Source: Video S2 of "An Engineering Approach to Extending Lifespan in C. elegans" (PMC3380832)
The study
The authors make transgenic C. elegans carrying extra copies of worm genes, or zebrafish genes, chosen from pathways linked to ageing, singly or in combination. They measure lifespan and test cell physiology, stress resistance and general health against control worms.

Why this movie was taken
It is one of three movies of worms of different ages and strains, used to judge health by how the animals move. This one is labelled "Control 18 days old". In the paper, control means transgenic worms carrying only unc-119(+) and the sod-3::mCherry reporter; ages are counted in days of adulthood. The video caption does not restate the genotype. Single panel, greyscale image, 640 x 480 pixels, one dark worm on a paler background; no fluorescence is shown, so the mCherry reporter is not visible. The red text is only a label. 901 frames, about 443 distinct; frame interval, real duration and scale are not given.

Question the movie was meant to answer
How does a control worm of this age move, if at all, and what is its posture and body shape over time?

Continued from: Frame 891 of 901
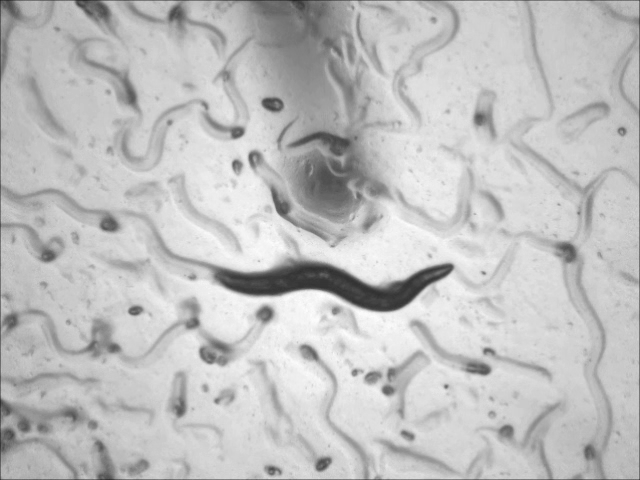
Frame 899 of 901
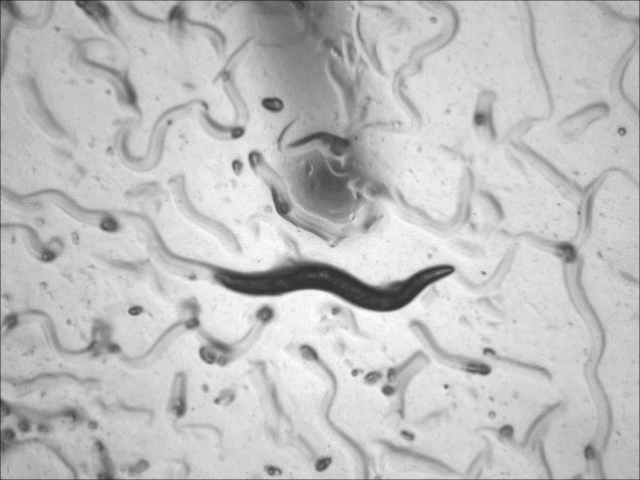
The worm starts a small outward tilt at its leading tip, so the nearly straight pose at frame 891 was another turning point and not a lasting rest. The tip moves away from the inner side by roughly a third of its own width while nearby agar marks hold still, and its upper edge becomes slightly rounded as the counter-bend begins to return. Opposing muscle near the tip is probably contracting again, because recoil toward straight would not add this curve. A slight release of inner-side muscle could contribute.

The segment behind keeps its outward lean, and the front bend, pale trunk marks and tapered far end show no clear advance. The tip thus keeps searching while the crawl is paused or too slow to detect. As the movie nears its end, this worm has shown persistent movement of its probable head but only brief, weak trunk propulsion; unprompted movement cannot show how much it could do if prodded.

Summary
The worm moves by contracting muscle on one side of its body while the opposite side relaxes; internal pressure and cuticle turn travelling bends into thrust. To about frame 559, only one end works visibly: the probable head curls into a hook and slowly opens, at irregular intervals of about 60–100 frames (hooked near 163, 222, 415 and 485; open near 290 and 379), while marks inside the trunk shift by only about one percent of body length. Near 525, the tip first counter-bends, so opposing muscle probably contracts too.

The body then slides slowly through nearly fixed bends, from about 559 to 731. Internal trunk marks advance by about an eighth of a body length, steadily at first and at about half that pace later. Trunk muscle is therefore probably active, but weakly. From about 731 the trunk does not advance, and the end of the movie is dominated by wider outward head swings (769–891). The leading end is probably the head: it leads the crawl, makes nested tip movements and carries a pale streak along its axis that turns with it, though no pharynx was resolved.

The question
The movie answers this partly. This control worm is alive and moves unprompted, mostly by slow, repeated bending of its probable head (1–559, 731–899), with one short, weak advance (559–731). Its trunk keeps a shallow S throughout, neither rod-straight nor limp, while the mobile end changes from a hook (1, 151) to upright (689) to an almost straight, outward-leaning pose (899). Its outline stays smooth and full, with no visible shrinkage or collapse. In the paper's movie of a 10-day control, with the same frame count and image size, the worm crawls almost continuously and travels roughly ten times as far; this assumes the same frame rate and magnification, and compares one worm with one. Staying in place while changing head posture resembles the weak-movement stage described in other ageing worms (PMC9524676). Without time, scale, prodding or more worms, the movie cannot give speed, separate low arousal from nerve or muscle decline, or show what is typical at day 18.

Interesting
1. Head bending often fails to recruit the trunk (1–559, 731–899). Head circuits may outlast trunk drive, or the worm may simply be resting. The uncoupling is clear; its cause is not. Prodding, optogenetic activation of ventral cord motor neurons versus direct muscle activation, and calcium imaging could separate these.

2. The head's range shifts from one-sided hooks to outward bends around the time of the advance: small at about 525, before it, and largest at 845–861, after it. This could be a change of behavioural state that releases opposing muscle. I am moderately sure of the shift, but one worm cannot show a link. Long recordings of many worms, with calcium imaging of head motor neurons and muscle, would test it.

3. The opened tip meets existing grooves (381, 899). Grooves may guide a weak worm mechanically, or by touch, or the contact may be chance. I am unsure. Compare smooth with grooved agar, and normal worms with touch-insensitive mutants.

